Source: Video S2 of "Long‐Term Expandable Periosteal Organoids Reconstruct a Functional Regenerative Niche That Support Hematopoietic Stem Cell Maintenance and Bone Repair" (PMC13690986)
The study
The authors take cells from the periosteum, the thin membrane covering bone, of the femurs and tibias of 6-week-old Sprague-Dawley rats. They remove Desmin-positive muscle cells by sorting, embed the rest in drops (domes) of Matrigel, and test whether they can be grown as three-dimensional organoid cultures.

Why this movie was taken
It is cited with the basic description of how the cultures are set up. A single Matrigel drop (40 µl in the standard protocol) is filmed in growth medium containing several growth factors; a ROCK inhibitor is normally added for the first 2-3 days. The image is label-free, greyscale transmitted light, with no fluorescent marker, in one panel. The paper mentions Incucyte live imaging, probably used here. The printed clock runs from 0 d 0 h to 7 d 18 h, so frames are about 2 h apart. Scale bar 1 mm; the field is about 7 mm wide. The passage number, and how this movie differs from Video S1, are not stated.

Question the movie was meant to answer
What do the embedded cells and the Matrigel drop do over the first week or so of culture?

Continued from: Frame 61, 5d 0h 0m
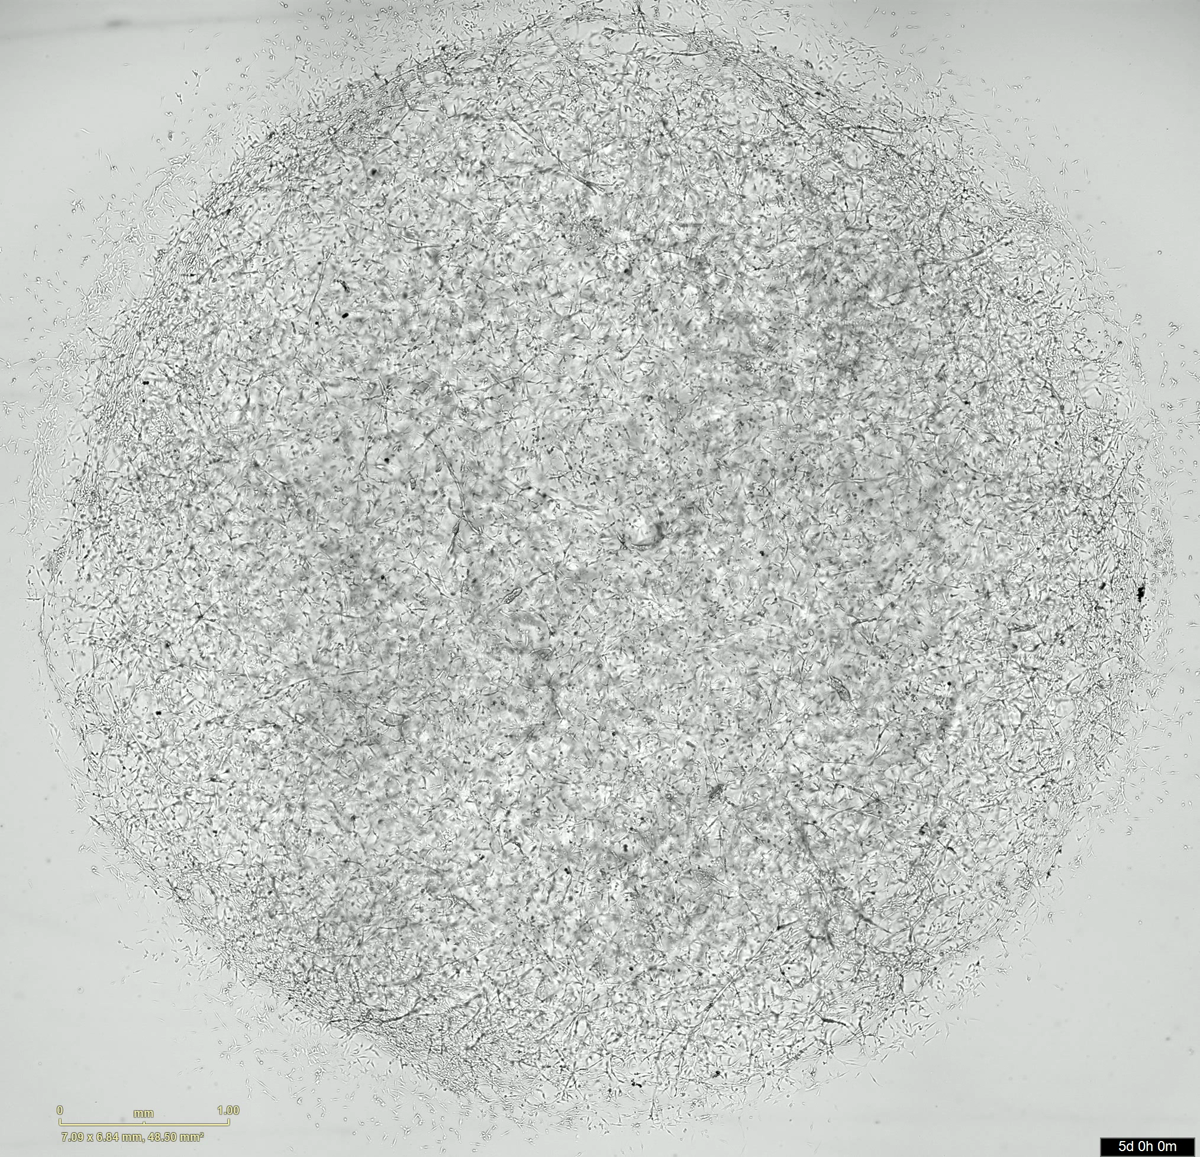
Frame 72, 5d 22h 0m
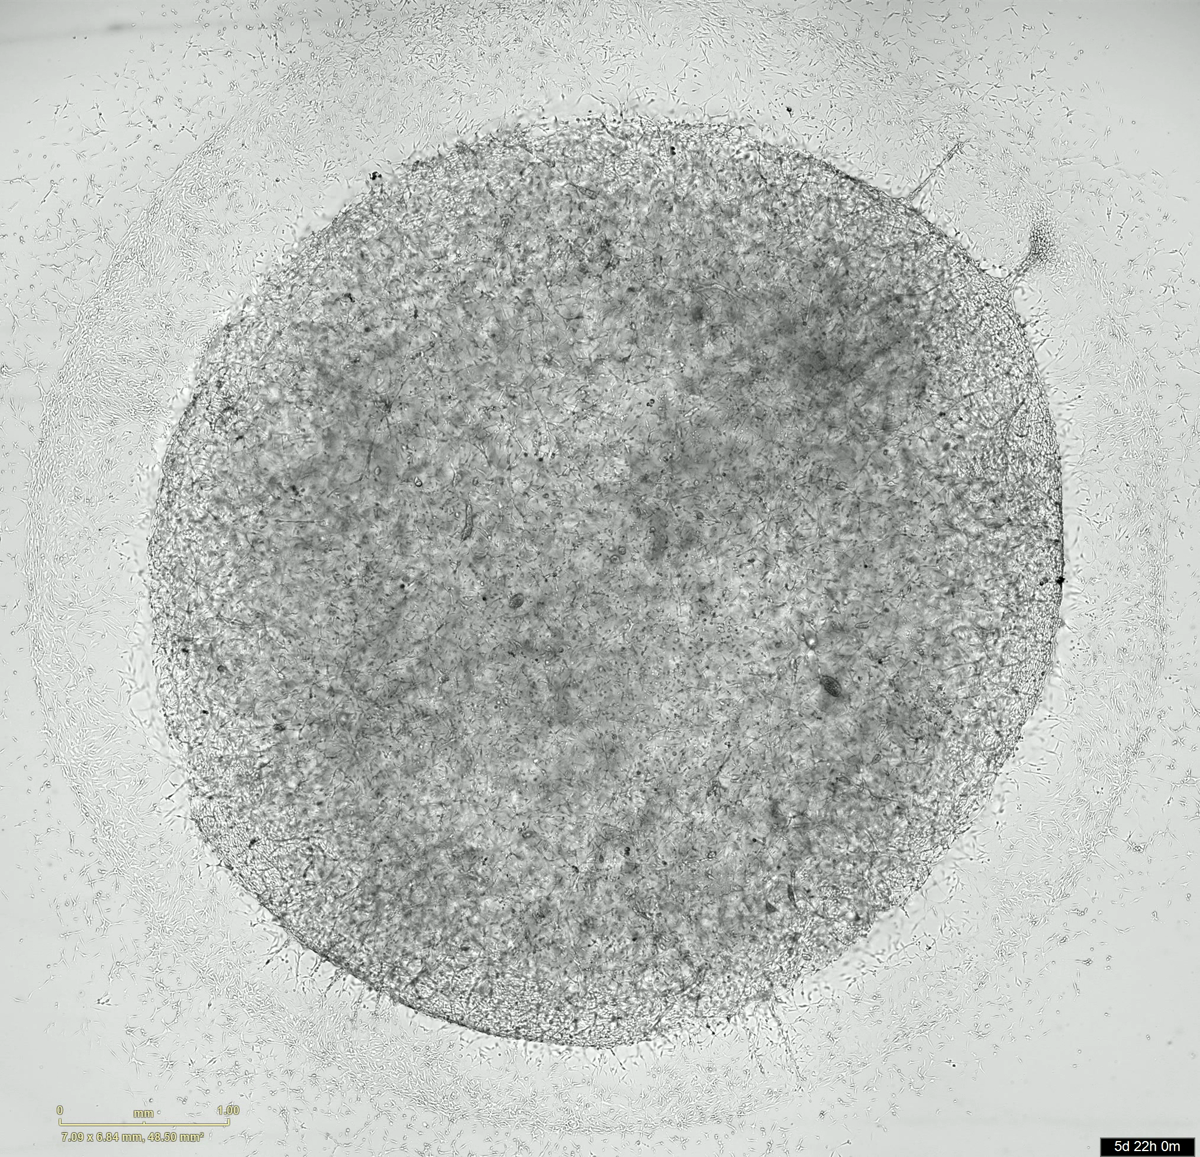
The periosteal cells now turn local pulling into whole-drop contraction. The gel narrows from about 6.5 to 5.4 mm at a fairly steady pace, losing roughly 30% of its projected area. A steady inward pull fits sustained actomyosin tension across a connected cell-gel network, while failing grip on the plastic lets the edge slide. Peaks in the margin round off as attachments apparently release. Two persist, drawn from about 5d 12h into tethers whose outer ends stay put as the gel retreats.

The interior darkens, probably because cells and matrix are concentrated into a smaller, perhaps thicker drop; division may contribute but is not shown. The central loop collapses into a blurred dark patch, further weakening a vessel reading. The two strands that shortened earlier stay as compact, lobed bodies about 0.12 and 0.18 mm long, and a third, forked strand shortens from about 0.55 to 0.23 mm, so cords keep drawing in as the gel slackens around them.

Cells on the plastic mark the former rim as a ring and populate the vacated ground, through being left behind, migrating and possibly dividing.

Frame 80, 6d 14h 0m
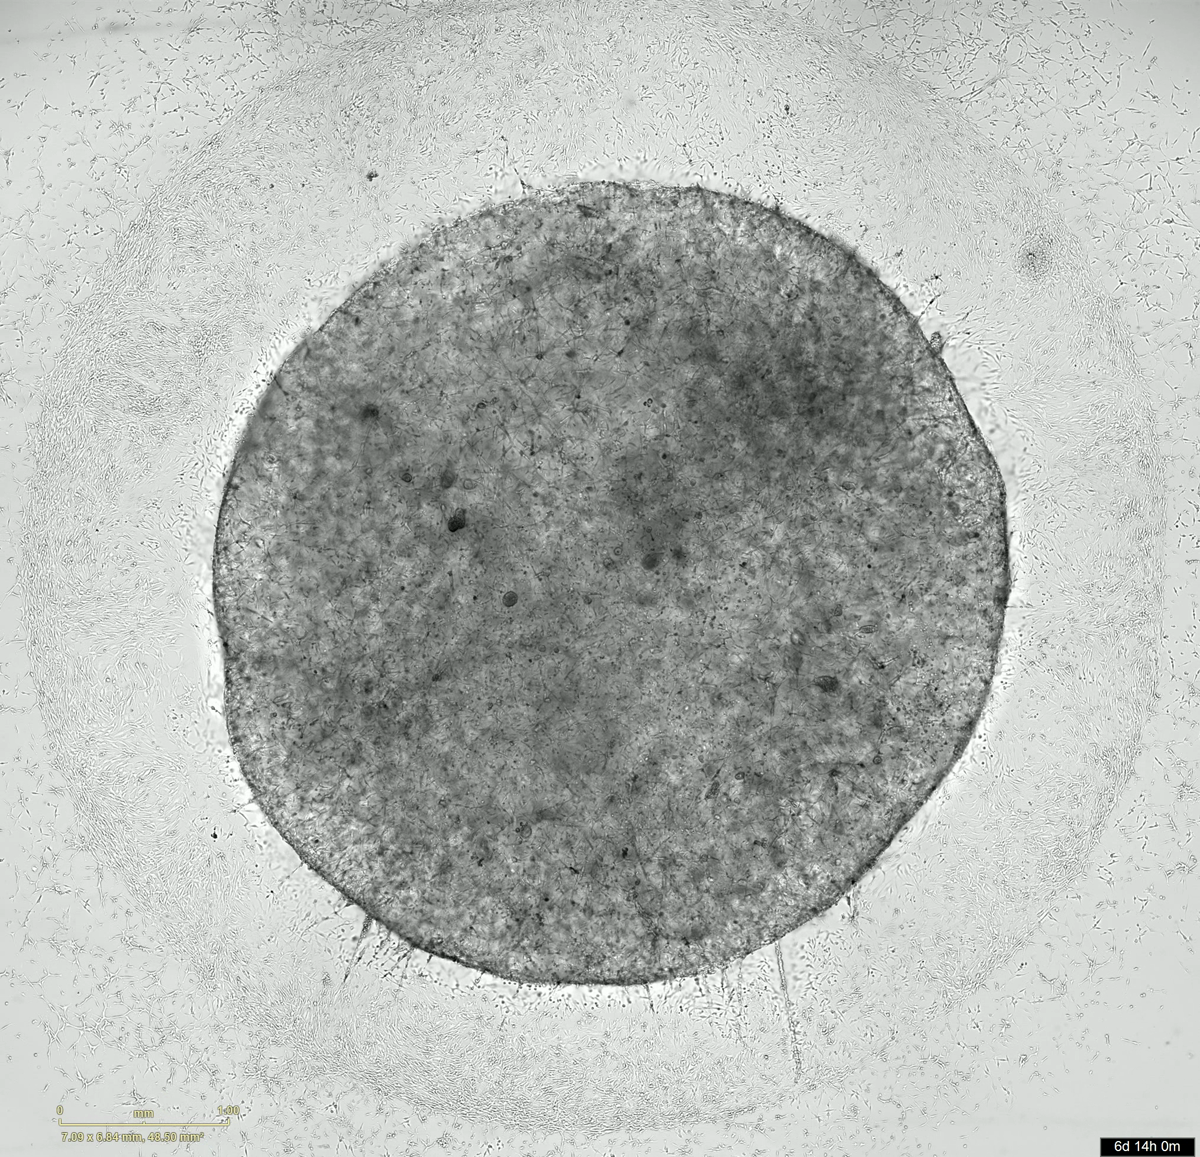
The periosteal cells keep compacting the drop at nearly the same pace, from about 5.4 to 4.7 mm wide, losing roughly another fifth of its area. This suggests that neither gel stiffening nor grip on the plastic yet limits their pull. The two tethers were under tension: one lets go by 6d 0h, leaving a short stub on the margin, and the other holds until between 6d 12h and 6d 14h, leaving a patch of cells at its anchor. Thinner strands along the opposite margin still hold and lengthen, one to about 0.85 mm.

The pale outer mesh narrows and the rim becomes a dark, smooth border, so the thin edge is probably rolling up or densifying as the drop thickens. Inside, the third strand shortens from about 0.23 to 0.17 mm by 6d 4h, then more slowly, ending as a thick, lobed body. Several rounded bodies near 0.1 mm also emerge; they may be condensing cell clusters, though refocused fragments could look similar.

On the plastic, cells thicken the ring at the old rim and fill the vacated ground, many lying along its curve, probably through both migration and division. Scattered cells beyond the old rim begin linking into short chains.

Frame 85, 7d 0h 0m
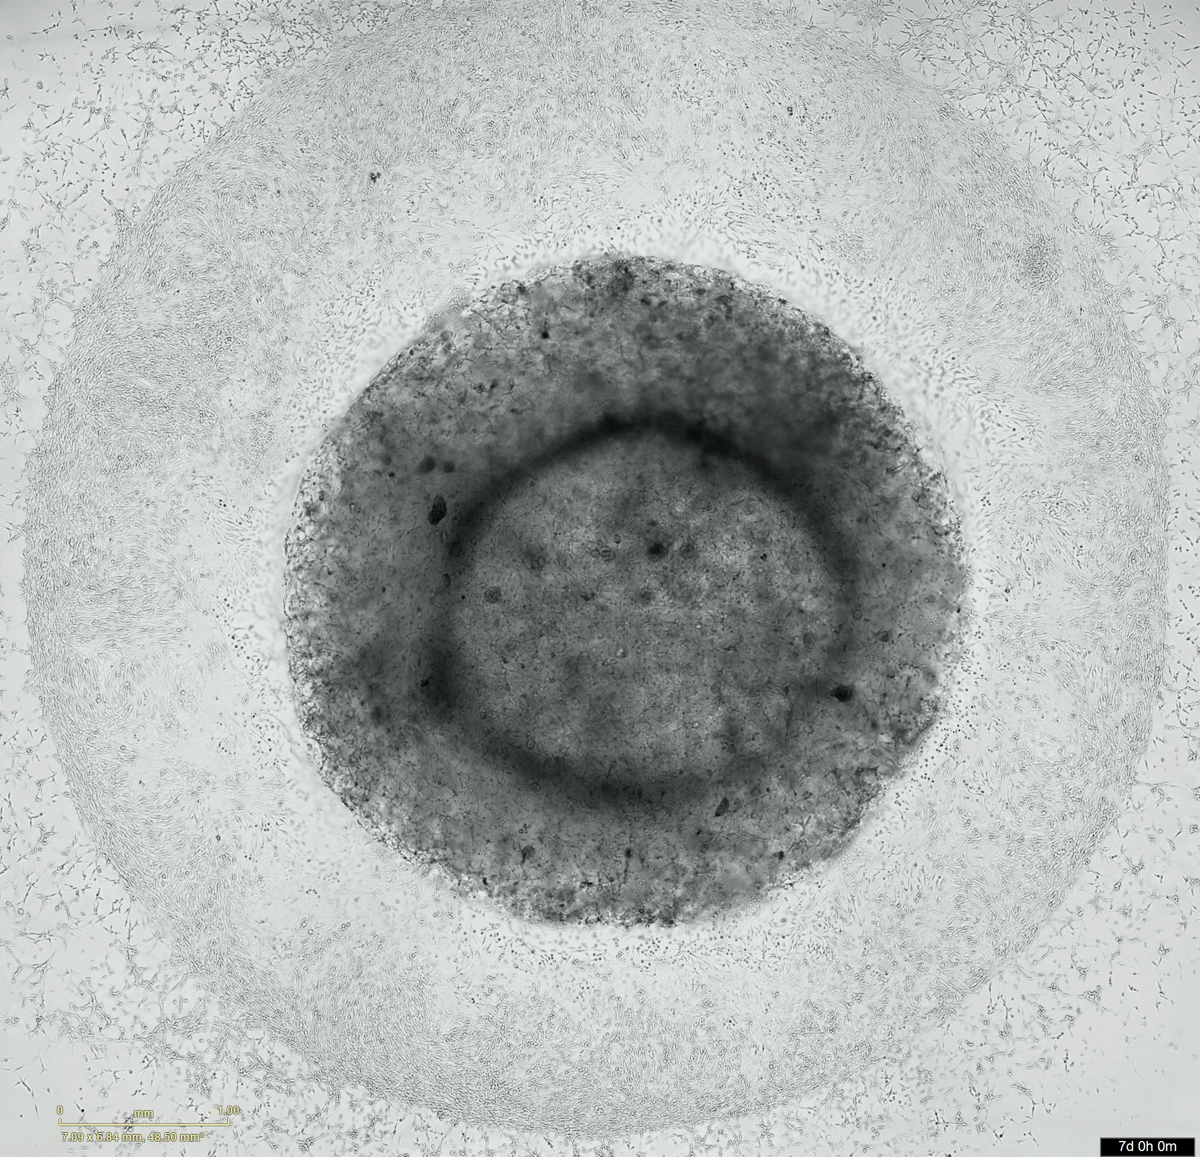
The periosteal cells have probably freed the drop's margin from the plastic, and their pull now curls it into a cup. The last long tethers let go between 6d 14h and 6d 16h, and by 6d 18h a faint dark arc appears inside the rim. The arc closes into a ring that narrows from about 3 to 2.3 mm between 6d 20h and 7d, while the drop itself shrinks from 4.7 to 4.0 mm over the interval, about twice as fast as before. In other systems, cell traction folds supports once they are freed from the substrate (PMC3521028).

The ring sweeps past a sharp dark body that barely moves, so it probably lies at another depth, as the lip of a folding margin would. Interior landmarks spread apart by roughly a tenth as the margin approaches them, so the smaller outline now reflects folding more than uniform compaction. Uneven tension, stronger on the upper side, could bend the gel this way; a shadow from a steepening dome is less likely but possible.

The smooth rim turns into a ragged cell mesh, while cells on the plastic appear denser, though a focus shift at 6d 18h accounts for part of that. Beyond the old rim, cells join into open loops and strands.

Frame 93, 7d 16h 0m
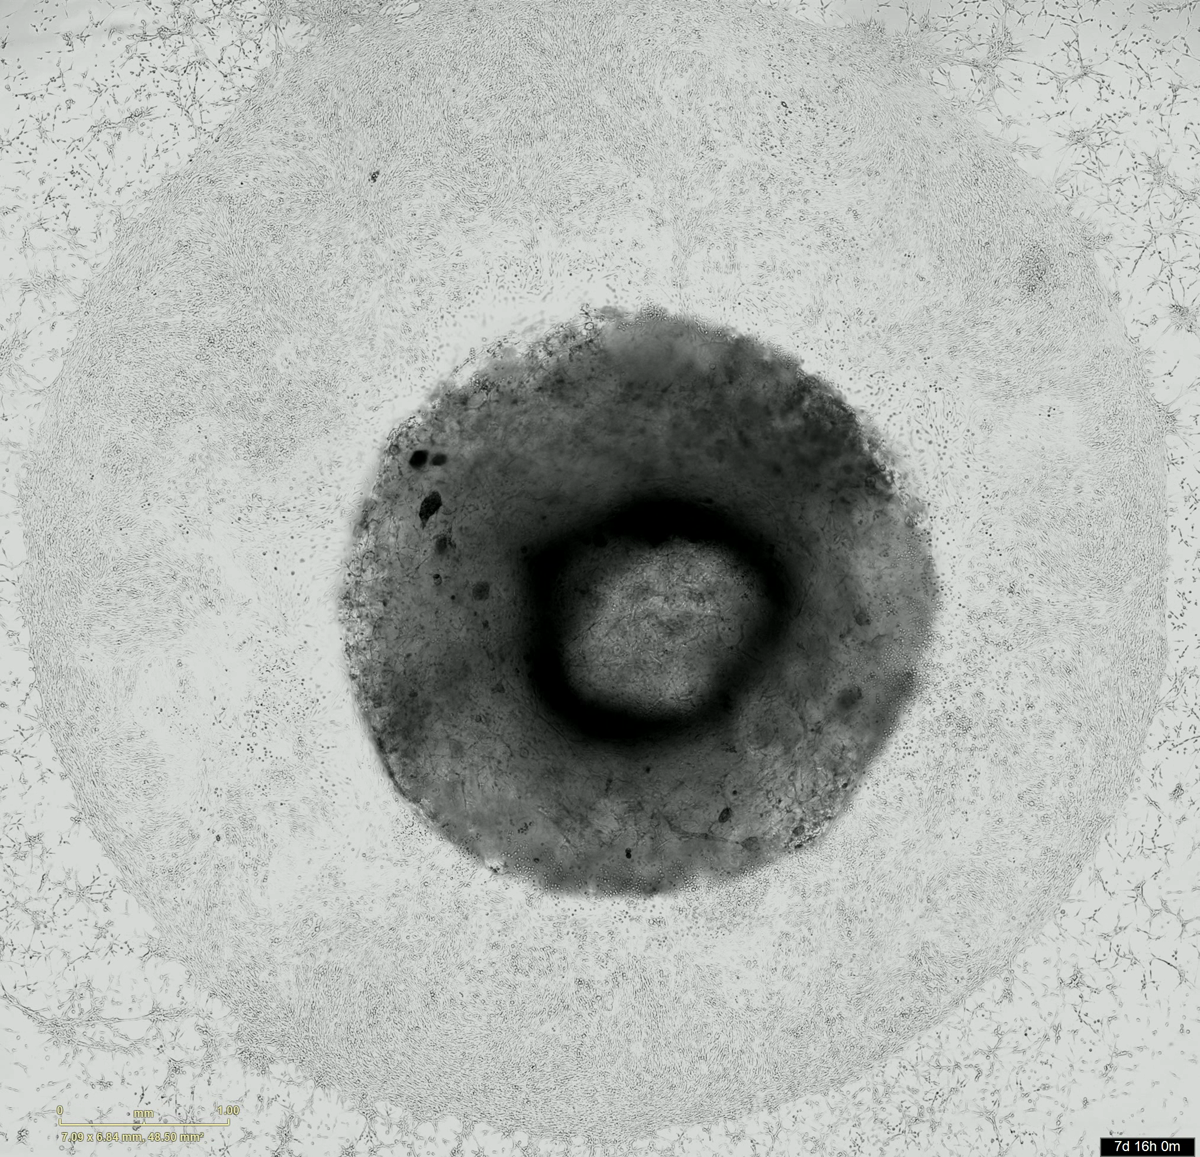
The periosteal cells keep curling the detached margin into a probable cup, but the closing is slowing. The opening inside the dark ring narrows from about 2.3 to 1.2 mm, mostly by 7d 10h, and barely changes after 7d 14h. The drop narrows from 4.0 to 3.6 mm and likewise levels off. Thicker, stiffer folds probably resist further bending, although weaker cell contraction could also slow it.

Several compact bodies barely move, and some pairs drift slightly apart while the ring passes over them and the margin nears them. This supports folding at another depth over a base that is not itself shrinking. The ring broadens and blackens, as a steepening or thickening fold would, although shadowing by a curved dome is still possible. The ragged mesh gives way along parts of the margin to smoother, granular patches, perhaps where the edge is turning over.

On the plastic, the cell carpet persists as the drop withdraws, although the newly vacated ground beside it carries scattered rounded cells that may be detaching, dividing or dying. Beyond the old rim, the loops and strands draw together into thick cords and star-shaped clumps, showing that cells there keep pulling on one another independently of the gel.

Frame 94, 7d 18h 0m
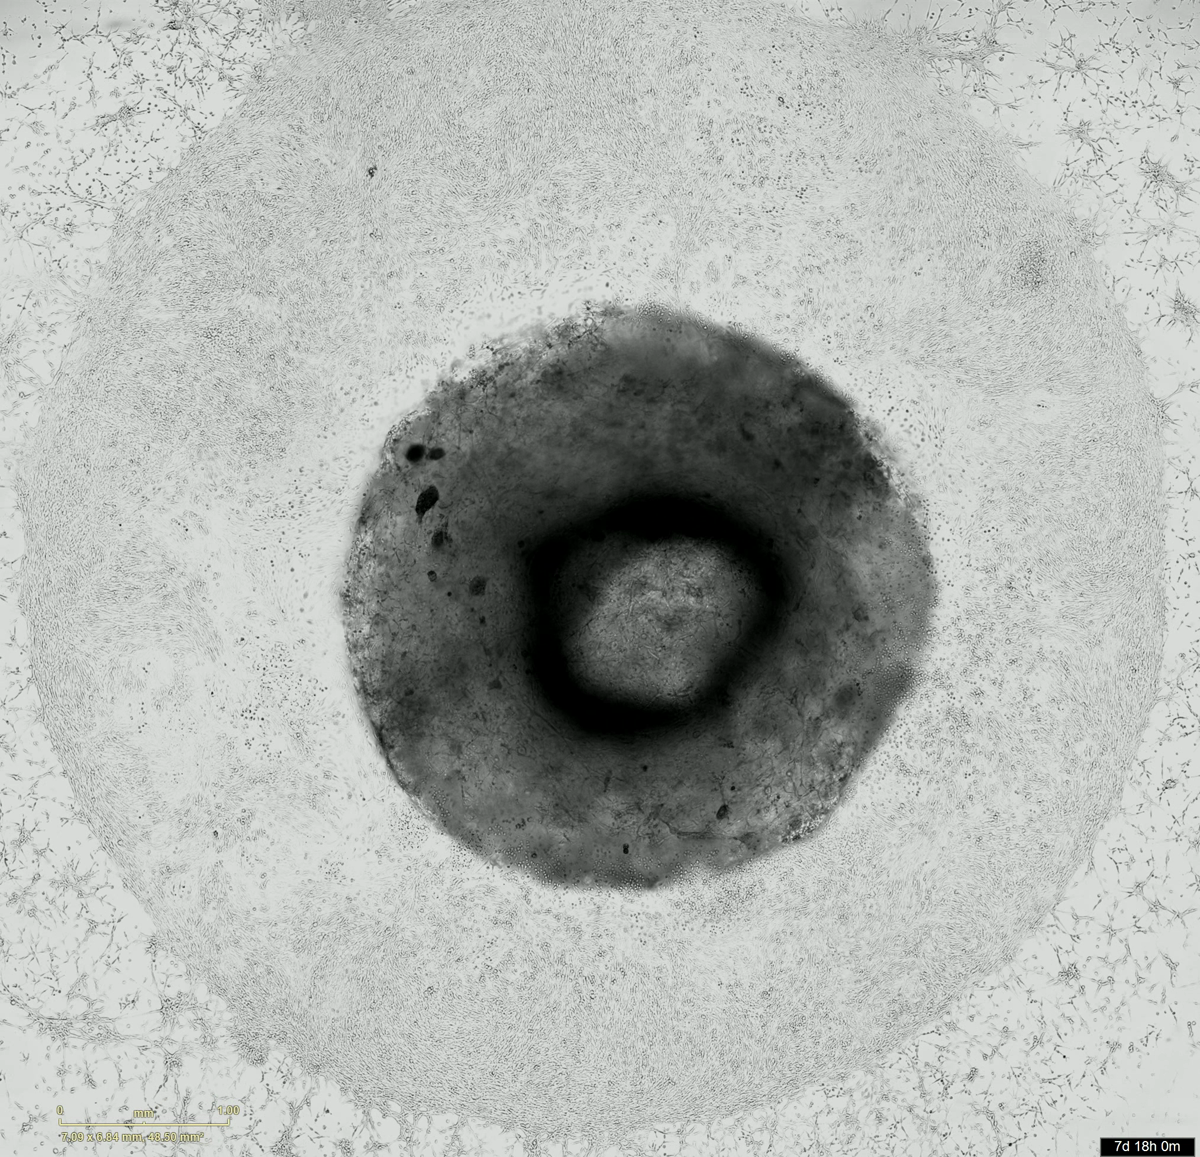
The periosteal cells are now holding the probably folded gel almost still, so the slowdown has become a near-plateau. The drop stays about 3.5 mm wide, and the opening inside the dark ring stays near 1.1-1.2 mm, with only slight shading creeping in from one side. Cell tension is probably close to balanced by the resistance of a thick, curled gel, although two hours is too short to rule out slow closing. The compact bodies keep their arrangement, and nothing shows them growing. A little more of the margin turns smooth, consistent with the edge still turning over locally.

Beyond the old rim, cells on the plastic draw some loose strands into tighter, star-shaped clumps, probably by pulling on each other and their anchors. The carpet they left behind stays intact.

By the end, the cells have spread, networked, contracted the drop, probably freed its margin, and seeded a separate layer on the plastic. Whether the drop's base has also let go, and whether cells are differentiating, cannot be judged here.

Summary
Periosteal cells turn a passive gel drop into a contractile tissue by gripping it, linking up and pulling. At 0d they are separate and round in a drop about 6.7 mm wide. A minority elongate by 1d. Spindles spread through the gel by 3d and form a loose, nearly drop-wide network by 4d. The gel first creeps slightly outward; from about 3d its outer part creeps inward behind a fixed rim. The margin itself retreats between 4d and 5d, probably as actomyosin tension passes through integrins and the joined network. Width then falls to 5.4 mm by 5d 22h and 4.7 mm by 6d 14h. Tethers to the plastic let go, the last long ones by 6d 16h, and a dark ring then closes inside the rim, probably because the freed margin curls into a cup. Near 7d 18h the drop almost stops at 3.5 mm, roughly a quarter of its starting projected area. Meanwhile, cells leave the gel from about 3d 12h and carpet the plastic. Division probably contributes, but I could not follow one.

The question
Over the week, the embedded cells spread, form a network, contract the drop and colonise the plastic, while the drop shrinks, lets go at its margin and probably folds. The movie answers this clearly for spreading (0d to 3d), gel contraction (slight from 3d, obvious from 5d to 7d 18h) and the cell layer outside the gel (5d onward). It answers only partly for growth: cell material increases by 5d, but division, migration and compaction cannot be separated. In the paper's sparser Video S1, a few isolated foci enlarge into dense, branching patches between about 2d and 6d, which makes division more likely here. Folding is inferred from one viewing direction. Some compact bodies are long strands that shortened and thickened, so they are not simply organoids grown from single cells; the origin of the others is not shown. Nor does the movie show whether cells differentiate, or whether this one drop is typical.

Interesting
1. The outer gel starts to creep inward near 3d, before the network spans the drop and about when ROCK inhibitor would normally be withdrawn; the margin follows 1-2 days later. Returning ROCK activity may start the pull, with connectivity and failing grip on the plastic setting when the rim moves. In hepatic stellate cells, ROCK inhibitors reduce gel contraction (PMC9888688). The order is clear, the cause is not. Vary cell density and withdrawal time separately, and add blebbistatin.

2. The dark ring forms just after the last long tethers release and passes over base landmarks that spread apart rather than converge. A freed margin may fold under uneven tension, as cell traction folds microplates released from their substrate (PMC3521028). I am moderately confident; shadowing by a steep dome remains possible. Image side-on or by optical coherence tomography, and cut tethers early.

3. The cell carpet stops sharply at the old rim, while cells beyond it stay sparse, link into loops from about 6d 14h and gather into star-shaped clumps. Matrigel residue may mark the footprint and favour spreading, although cells left behind by the retreating edge could also explain it. The border is clear, the mechanism a guess. Stain the plastic for laminin, and reseed cells on footprints of removed, cell-free drops.

